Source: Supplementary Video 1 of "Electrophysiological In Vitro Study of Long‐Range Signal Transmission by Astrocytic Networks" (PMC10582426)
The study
The authors build a multi-electrode device in which two separate groups of neurons and astrocytes are linked only by a bridge of astrocytes in a 3D gel, and ask whether astrocytes alone can carry signals between the groups.

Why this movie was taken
It is part of testing the astrocyte culture used for the bridge, without neurons. Primary cortical astrocytes from newborn rats, matured about one month, were grown for 5 days in a collagen, Matrigel and hyaluronic acid gel. They are loaded with Fluo-4, a calcium dye (shown in grey, brighter when calcium rises; non-ratiometric, so brightness also depends on dye loading and focus). ATP, a chemical transmitter, is applied at 100 µM; its source was originally at the top right corner of the field. Single panel, live spinning disk confocal, 37 °C, recorded at 5 Hz (0.2 s per image). The file appears to repeat images, with about 451 distinct out of 901. No clock or scale bar is visible in the frames supplied, and the moment of ATP addition is not stated.

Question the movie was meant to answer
Does calcium in the astrocytes change after ATP is applied, and if so, where, when and in what spatial pattern?

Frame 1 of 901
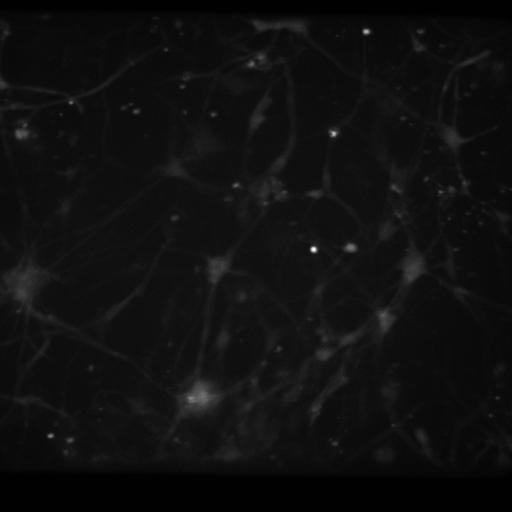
These cortical astrocytes have settled in a soft 3D matrix and extended long, branching processes from compact cell bodies. Many processes reach toward or meet neighbouring cells, forming an open mesh, and blurred cells lie above or below the focal plane. Whether the contacts carry gap junctions cannot be seen here.

Astrocytes do not rely on action potentials; they signal largely through cytosolic calcium. In other astrocyte cultures, ATP opens P2X channels and activates P2Y receptors, whose Gq pathway makes IP3 and releases calcium from the endoplasmic reticulum; SERCA pumps then refill the store. IP3 passing through connexin channels, and ATP released by responding cells, can relay the signal. The experiment asks whether ATP arriving from one corner raises calcium, and whether the rise follows the ATP as it spreads or travels cell to cell.

For now the network looks to be at rest: Fluo-4 is faint in most cell bodies and fainter in their thin processes, with no group of neighbours raised together. One brighter soma in the lower part of the network could hold more calcium, or simply more dye or thickness. The small, intense round spots are probably dye-filled debris or dying cells. A single frame cannot exclude slow spontaneous activity.

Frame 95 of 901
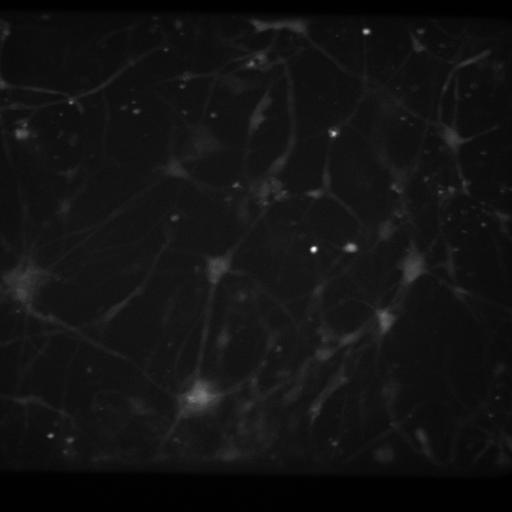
The astrocytes are producing brief, local calcium transients, with no network-wide response so far. Fluo-4 first brightens in the thick process of the large cell at the left edge, near its soma. The rise then shifts outward along the process and fades, while the soma barely changes. As it reaches the place where a slender neighbouring process crosses, that process lights up and carries the signal on along its own length before falling back almost to its starting level. Meanwhile one branch of the forked cell near the centre brightens, followed by a process just beyond its tip. Near the end, a soma at the lower right starts to rise. Each event lasts roughly 1-3 s if each image is shown twice.

The outward shift suggests regenerative release from the endoplasmic reticulum, each site triggering the next, with pumps then clearing the calcium; entry through membrane channels could contribute. Steady neighbours argue against focus drift. The left cell and its neighbour fire in sequence where they cross, which fits a hand-off but doesn't prove that a signal passed between them.

These scattered events do not spread from the ATP corner, so they are probably spontaneous. "At rest" was too strong: a short process below the left cell has dimmed since the first frame, probably the end of an earlier transient.

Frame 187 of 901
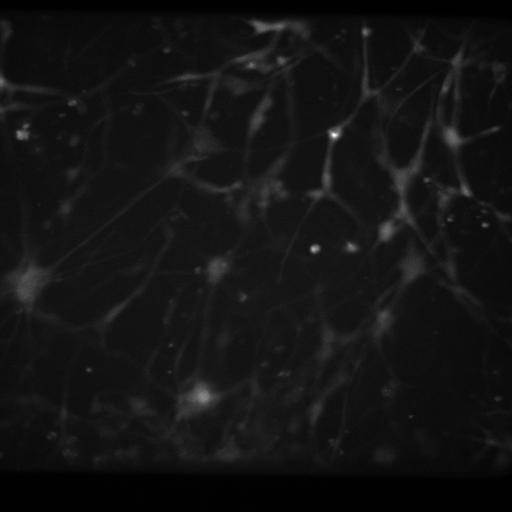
The astrocytes nearest the ATP source are probably beginning to respond. Late in the interval, Fluo-4 brightens first in an upright process of the cell near the right edge, close to the ATP corner, then within about 0.6 s in that cell's soma. Over the next second, if images are duplicated, it rises in a second upright process further in, in the stem of the forked cell and in the Y-shaped astrocyte, while the first process already fades. Unlike the earlier isolated transients, this rise recruits several neighbours in order away from the source. ATP reaching their purinergic receptors would explain it, probably through IP3-driven store release with some P2X entry. So few cells cannot separate diffusing ATP from cell-to-cell relay.

About 5 s before that, the whole preparation shifts slightly and refocuses: debris blurs, some lower somata and processes fade and others sharpen. Disturbance of the gel during ATP addition could cause this, but the frames don't show it. Just as it happens, a process at the far upper left fires, its rise running outward to the field edge over about 2.5 s. That order and direction are not those of refocusing. The process lies far from the ATP corner, so this event is more likely spontaneous or mechanically triggered than driven by ATP. Most lower cells show no clear calcium rise yet.

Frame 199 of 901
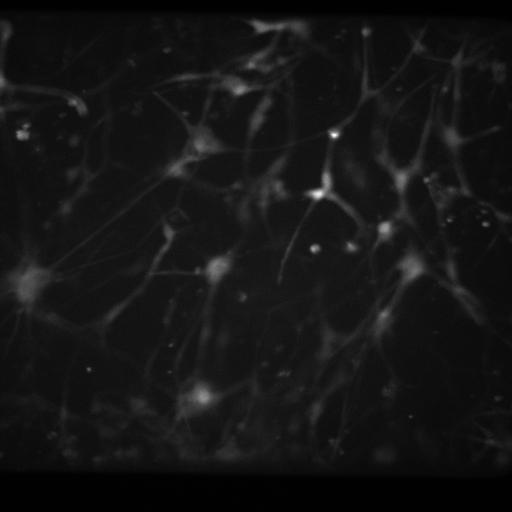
The calcium response is now recruiting astrocytes progressively farther from the ATP corner. After the Y-shaped astrocyte, Fluo-4 rises in the somata below it, then in two upper-central somata and the forked cell, and last in a slender cell left of centre and the central soma. In the forked cell, the rise moves from the stem to the fork and out along its branches, consistent with store release triggering further release. Debris stays equally sharp, so a focus shift is unlikely to explain this sequence.

The upright process near the source has already recovered, probably because SERCA and membrane pumps cleared its calcium. The large left soma and the bright lower soma have barely changed.

This recruitment takes only about 1.2 s if images are duplicated. Such near-simultaneous onset, including cells with no visible connection, favours ATP carried through the fluid over relay alone. The process at the far upper left does not fit a simple front: it brightens as early as cells much closer to the source, and its rise runs inward from the field edge, toward the ATP side. A signal from a cell outside the field, uneven ATP flow or independent firing could explain that.

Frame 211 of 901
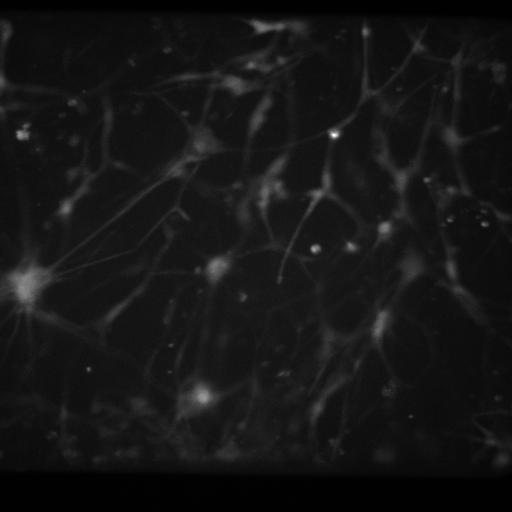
The calcium response has now reached the far side of the network, while cells recruited earlier recover. Fluo-4 rises in a slender upper-left cell and the large left soma, which had not responded before; the soma keeps brightening, and its processes toward the upper-central astrocytes light up too. Thin processes reaching the central soma also emerge, and some lower-right processes brighten. The bright lower soma still barely changes.

Near the source, the soma below the Y-shaped astrocyte fades as the process beneath it rises. In the forked cell, calcium falls at the fork but persists along the long branch to its tip, supporting outward-moving release followed by clearance.

The rise moves along the straight link from the upper-central cells toward the left soma, as a relay would. But the left cell's thick lower process, on the far side of its soma, had already brightened about 1 s before the soma, and the link's end at the soma lights no earlier than the soma itself. The left cell therefore probably started its own response, which fits ATP reaching it through the fluid. Cells recruited early fall halfway back within roughly 1 s if images are duplicated, which is quick for store-driven somatic transients, so the file's time base may be compressed.

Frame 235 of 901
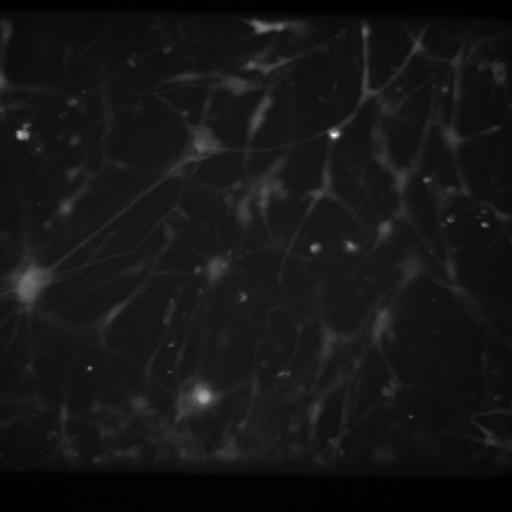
The last astrocytes are recruited early in this interval, and the network then turns mostly to clearing calcium. The large left soma peaks within about 0.6 s, while a group of cell bodies between the upper-central soma and the forked cell, and processes at the lower right, also reach their maximum. The left soma's rise spreads outward into its end of the straight link after the upper part of that link has already lit, so the link appears to be lit from both ends. The left soma then dims, the slender upper-left cell holds its signal slightly longer, and the central soma, the forked cell and the soma below the Y-shaped astrocyte fall too.

The decline is spread over about 2 s if images are duplicated, slower than the abrupt rise. SERCA and membrane pumps probably remove calcium as store release wanes. If ATP remains, receptor desensitization or partly emptied stores could explain why release is not sustained. Fine processes around the left soma fade more completely than its body, as expected from their high surface-to-volume ratio.

The second upright process near the ATP corner starts to brighten again at the end, about 5 s after its first rise. Small debris sharpens too, so refocusing contributes to the clearer upper-central soma, but it doesn't readily explain this late, local rise.

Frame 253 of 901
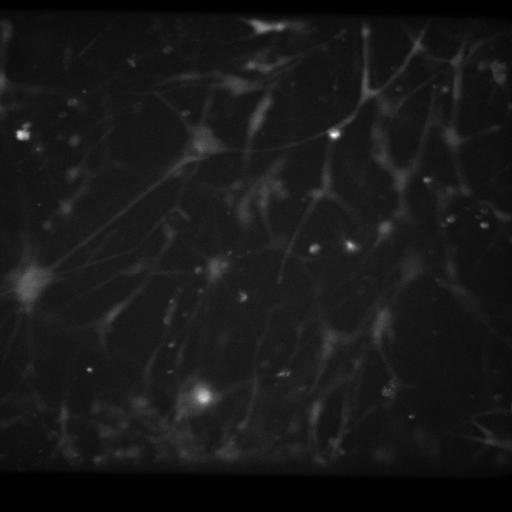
Most astrocytes continue to clear the ATP-evoked calcium, but processes near the source are releasing calcium again. Fluo-4 peaks first in the second upright process near the ATP corner; the rise passes the junction below it and, within about 1 s if images are duplicated, brightens the thick part of the curved process beside the round spot. The upright process of the right-edge cell, first to respond in the main wave, fires again at about the same time, some 7 s after its first response. The large left soma keeps dimming and the slender upper-left cell has almost disappeared into background, so pumps still outpace release and entry across most of the network.

The flash in the curved process peaks and falls within about 1 s, and the right-edge process is fading by the end. Short, successive transients fit renewed IP3-driven release from partly refilled stores better than refocusing, although P2X entry while ATP remains could contribute. Their place near the source suggests that ATP is still effective there.

The forked cell and upper-central soma show no matching rise. The signal travels along a short stretch of process, but it is neither a second network wave nor proof of cell-to-cell relay.

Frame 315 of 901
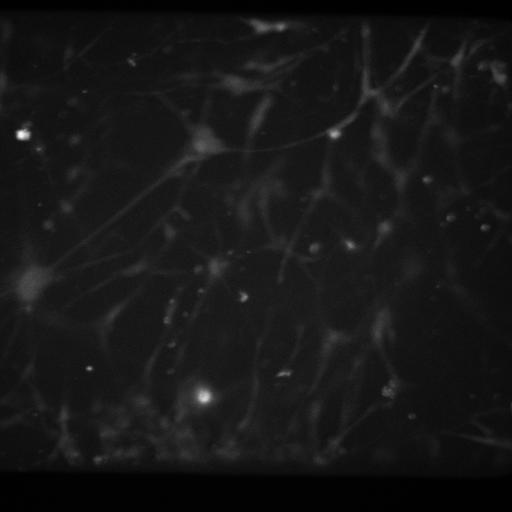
One astrocyte in the lower network now gives a late calcium transient of its own. Fluo-4 brightens in the cell body and short process beside the intense round spot, rises within about 0.5 s if images are duplicated, then falls to near its starting level over roughly 2 s. Neighbours, including the large left soma and central soma, show no matching rise. The spot shows no matching steep fall, so the earlier "bright lower soma" was probably dye-filled material or a compromised cell overlying this responsive astrocyte.

This cell fires several seconds after the main wave. Later arrival of ATP through the gel, lower receptor sensitivity or slow IP3 build-up could explain that, but so could a spontaneous event. The abrupt rise and slower fall fit store release followed by pumping.

Elsewhere calcium stays low. The upright process of the right-edge cell finishes clearing its second transient within the first couple of seconds. The forked cell then fades while other fine processes sharpen, indicating focal drift. The thick part of the curved process gives no new transient.

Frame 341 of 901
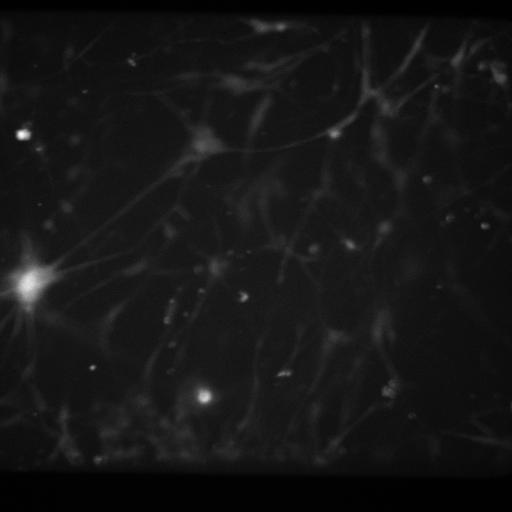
The large left astrocyte is mounting a second calcium response, stronger than anything else in the network at this moment. Fluo-4 rises first in its broad, blurred lower process, then within about 1 s (if images are duplicated) in the soma. The soma holds an intermediate level briefly, then climbs steeply as its fine radiating processes light up and the broad process fades.

This order suggests that local release in the process reached the soma and, past a threshold, triggered store-wide release through IP3 receptors, which calcium itself sensitizes. The process could instead belong to an overlapping cell. A repeat about 13 s after the first response implies that the stores had refilled enough to release again, so this may be an oscillation driven by lingering ATP, though spontaneous activity remains possible.

The upper-central and central somata stay unchanged and debris remains equally sharp, arguing against refocusing. The event is confined to this cell so far, with no sign of relay.

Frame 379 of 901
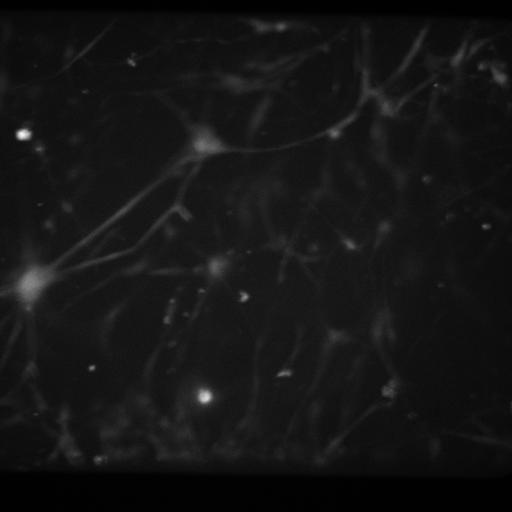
The large left astrocyte now sends its calcium rise outward along its processes, and neighbouring cells become active, the clearest sign so far of possible cell-to-cell signalling. Fluo-4 first brightens in the parts of two processes nearest the soma. In the lower one, the rise then passes the bend and reaches the small fork below the upper-central astrocyte. A little over 2 s after the start, if images are duplicated, the upper-central soma rises steeply, followed by the central soma and then the process on its left. Meanwhile the left soma dims by about half.

Each release site probably triggers the next through IP3 receptors. The front travels toward the ATP corner, so ATP diffusing from there explains it poorly. But the upper-central soma rises just as the lower front arrives at the fork, before the stretch from fork to soma lights, and the straight process is then lit only to about its middle. Neither visible front had touched that soma. ATP released by the left cell, an unseen contact or an independent oscillation could explain its rise; IP3 passing through gap junctions along these processes is less directly supported.

Focal drift continues, as fading debris shows, but it is too gradual to produce somatic rises that climb within about 1 s.

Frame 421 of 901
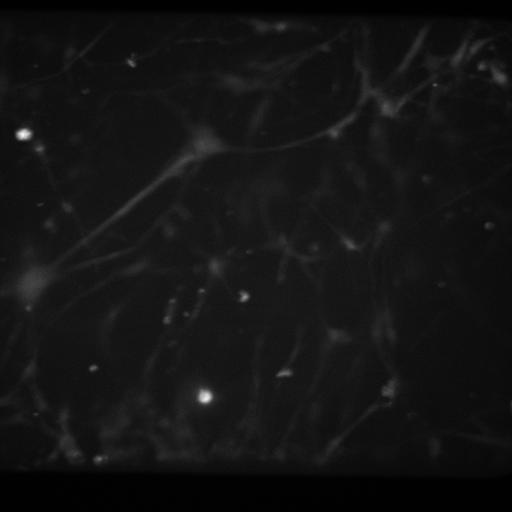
The upper-central astrocyte now passes its calcium rise onward: as its soma dims, Fluo-4 brightens along the thin curved process leaving it and then, about 1-1.5 s later if images are duplicated, flashes in the thicker part beside the round spot. The signal has thus moved from near the left soma's neighbours toward the ATP source, the opposite way to the main wave. Regenerative release within one cell's process would explain this stretch, while how the upper-central soma was first activated remains open.

The large left astrocyte is clearing its second rise from the soma while the signal still travels down its straight upper process, which brightens first midway and then at its far end over about 2 s before fading. A front that outlasts its source suggests release regenerating along the process, each site pumped clear after firing. The upper-central soma is already falling when that front arrives, so this process did not trigger its rise. That soma may now be refractory, with inactivated IP3 receptors or depleted stores.

The stretch between the lower fork and the upper-central soma brightens only briefly, after that soma has peaked. The central soma, its leftward process and the lower process with its fork all dim, and the straight process fades last. No further cell body is clearly recruited, so activity stays local.

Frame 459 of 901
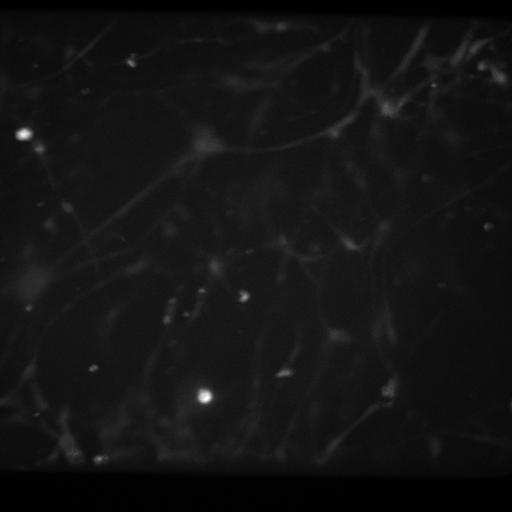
The large left astrocyte is bringing its second calcium rise to an end, and no neighbour has taken up the signal. Its soma and its straight process toward the upper-central astrocyte dim smoothly over about 3.8 s, if images are duplicated. The process fades in place, with its middle bright longest and no front moving along it, so regenerative release has probably stopped and SERCA and membrane pumps now dominate. Open IP3 receptors may have closed as IP3 fell or as high calcium inhibited them.

The slow decay after a steep rise fits pumping better than focus drift. A beaded strand crossing the process does sharpen slightly, so a small focal shift may add to the soma's fading.

The upper-central soma stays dim, so the front that reached that end set off no delayed rise there. Elsewhere the network is quiet, and any lingering ATP is not sustaining visible release.

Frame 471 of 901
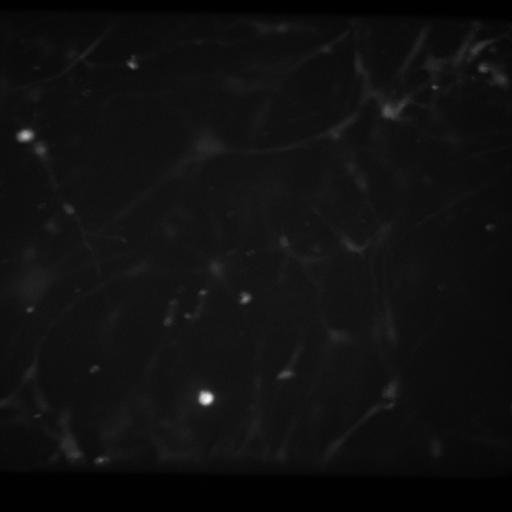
The astrocytes show no new calcium response, and the sudden dimming at the end is probably not calcium clearance. For about 1 s, if images are duplicated, the network stays quiet apart from a small step in brightness that lifts cells and debris together. Fluo-4 in the large left soma, its straight process and the upper-central soma shows no rise of its own, so the second response has nearly run its course and no neighbour has taken it up.

Then, within a single image step, cells across the whole network dim together, along with the background and the debris spot at the upper left, and everything shifts slightly. Pumps working separately in each cell would not act in such unison, nor dim debris. The beaded strand stays sharp while the straight process nearly vanishes, so a focal shift is likely, perhaps with a break in recording or a change in illumination. Gel disturbance, even another addition, is possible but not shown. Some calcium could have fallen during an unseen gap, so later rises should be judged against this new baseline.

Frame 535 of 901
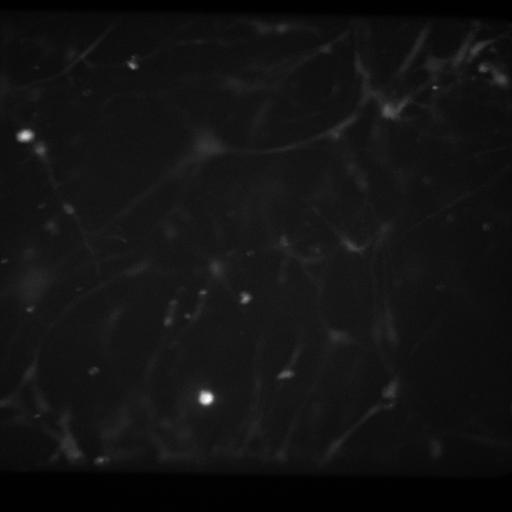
The astrocytes are mostly quiet, but the long curved process joining the upper-central soma to the side nearest the ATP source produces a local calcium transient. It changes little at first. Fluo-4 then rises abruptly along its thicker part near the source, stays up for a little over 1 s if images are duplicated, and falls again. As this part dims, the thinner stretch toward the soma becomes faintly brighter, so the release may be moving inward as pumps clear it behind.

The bright spot beside it stays steady, so refocusing is unlikely to explain the rise and fall. This same segment has flashed before, so it may be a favoured release site. IP3-driven store release prompted by lingering ATP would fit, but so would a spontaneous event. The soma brightens only slightly by the end, and no other cell clearly follows, so neither a somatic response nor relay is established.

Fine processes and background elsewhere slowly brighten together and new debris comes into view, which suggests continuing focal drift rather than network-wide calcium.

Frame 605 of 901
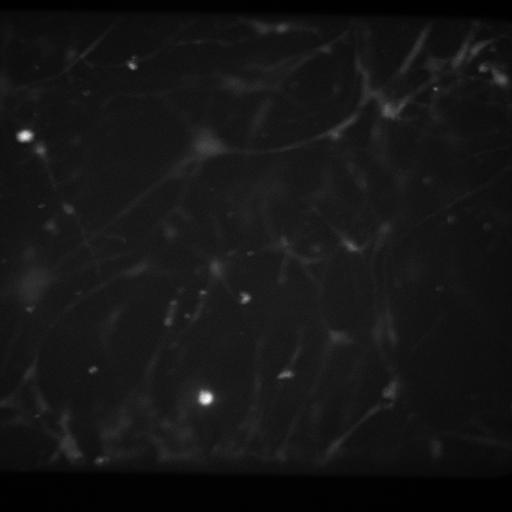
The astrocytes produce no strong new calcium transient over about 7 s, if images are duplicated. The thin stretch of the curved process loses its remaining Fluo-4 signal within the first 2 s or so, probably as pumps finish clearing the last local release. Late in the interval a faint rise passes along the process at the far upper left toward the field edge; it is weak, but its movement suggests a small local release.

The upper-central soma brightens gradually as the thin stretch fades, then holds nearly steady. Weak calcium spread from the process could contribute. However, the rise lacks the steep onset and decay of earlier responses, and fine processes across the network slowly become clearer at the same time while some debris sharpens and other debris fades. Continuing focal drift therefore explains most of the change, and inward spread to the soma remains unproven.

The large left soma also brightens slightly, without a front along its processes, so no third response or relay is evident. Any ATP still present is not driving synchronous release, perhaps because receptors have desensitized or ATP has been diluted or broken down.

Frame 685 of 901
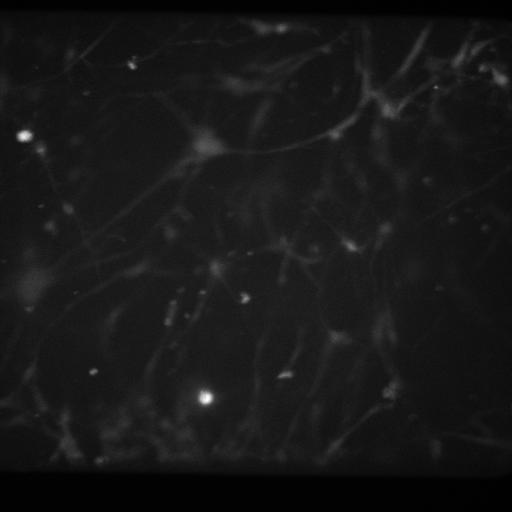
The curved process between the upper-central soma and the ATP side fires another local calcium transient about midway through this otherwise quiet interval. Fluo-4 rises first in the stretch around the round spot, then, within about 0.5 s if images are duplicated, in the thick part toward the source and in the thin part toward the soma, and is almost gone about 1 s later. A rise that spreads both ways from one place suggests store release starting locally and regenerating along the process, followed by pumping. A little before, a small rise at the far upper left ends at the field edge.

The upper-central soma brightens slowly throughout, without a steep rise and fall of its own. It had begun before the transient, so calcium feeding in from the process can explain only part of it at most. Store-operated entry as its stores refill cannot be excluded with Fluo-4 alone, but fine processes also emerge in unconnected cells, while processes at the lower left fade and the soma at the lower right loses its compact outline. That mixture fits continuing focal drift.

The large left soma gives no third response, so its two earlier rises have not become a regular oscillation. Any remaining ATP is driving no visible network-wide activity.

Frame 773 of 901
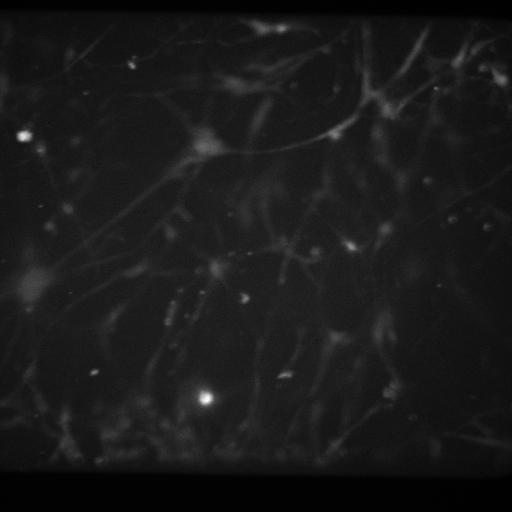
The upper-central astrocyte gives a somatic calcium transient of its own early in this interval. Fluo-4 climbs in its soma over about 1.5 s, if images are duplicated, and falls most of the way back over a similar time. As it falls, the base of the straight process toward the large left astrocyte brightens modestly, so the release probably spreads outward into that process without travelling along it. The curved process shows no rise just beforehand, its last flash having come about 5 s earlier, so it did not directly trigger the soma. Lingering ATP or spontaneous release could have.

The curved process then changes little until near the end, when Fluo-4 rises abruptly along its thicker part beside the bright spot. The thin stretch changes little and the soma does not respond this time. This segment last fired about 13 s ago, so it may be a preferred release site, perhaps with dense IP3 receptors or local receptor input, whose store has refilled. Only the onset is visible, so its decay cannot yet be judged.

The large left soma and its straight process become gradually clearer while a lower-left process fades, which fits continuing focal drift. Drift doesn't explain the soma's rise and fall or the late, local rise. No other cell is clearly recruited.

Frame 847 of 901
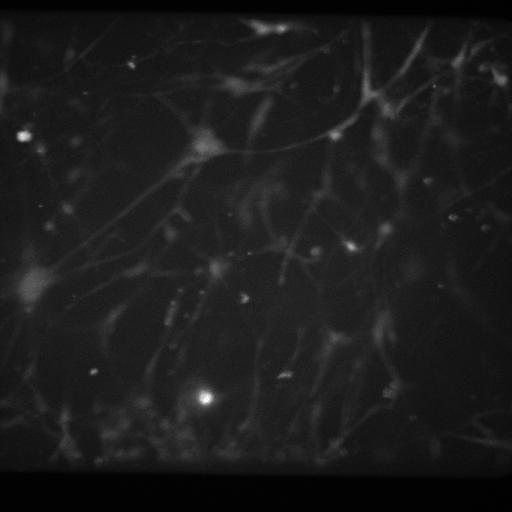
Several astrocytes are active again in loose succession, without a wave from the ATP side. The curved process keeps its thicker part raised for about 2.5 s, if images are duplicated, gives one brief further flash, and is back to its starting level by about 3.5 s. The thin stretch and the upper-central soma show no matching transient, so that release stayed local. Near its end, Fluo-4 begins to rise in the central soma, then in the process on its left, and over the following 2-3 s, more weakly, in the lower fork and the large left soma. The central soma clears as these reach their peak.

Meanwhile processes in the upper field and at the far upper-left edge light briefly, and in the last 1.5 s the second upright process near the ATP corner and the junction below it brighten strongly. Steady debris argues against refocusing as the cause, although slow drift continues.

The order from central soma to its process, fork and left soma would fit a weak relay, but the rises are small and gradual there, and independent store release in each cell is equally possible. The cells nearest the source respond last, so fresh ATP from that corner does not explain the sequence. Stores have evidently refilled enough for several cells to fire, though nothing synchronizes them.

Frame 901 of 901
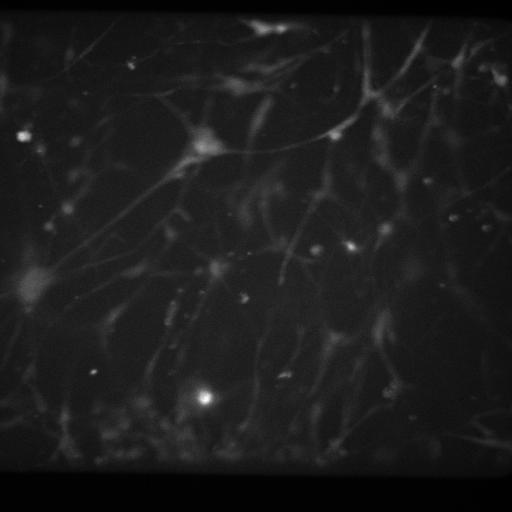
Several astrocytes are releasing calcium again, at different times rather than as a second network wave. Fluo-4 rises first in the slender process below and left of the central soma. The front then climbs a thin extension to the rounded body below the small fork, which flashes about 1.5 s later, if images are duplicated, as the starting segment dims. Such hand-off suggests regenerative store release with clearance behind it, but the frames cannot show whether the front crosses between cells. It heads toward the ATP corner, so fresh ATP from there explains it poorly. In the forked cell's long branch the rise starts at the tip and moves toward the fork, the reverse of its direction in the main wave, and in the slender upper-left cell it starts in the small body and then lights the branched process.

The upper-central soma brightens at about the same time as these, peaks and begins to fall. As it does, the rise spreads outward along the thin curved process, then into the base of the straight process, and in the last image the curved process flashes beside its spot. The second response of the left cell was followed by the same outward course along the curved process. Steady debris and this order make drift an unlikely cause. Stores are evidently still releasable; lingering ATP or spontaneous activity could drive this.

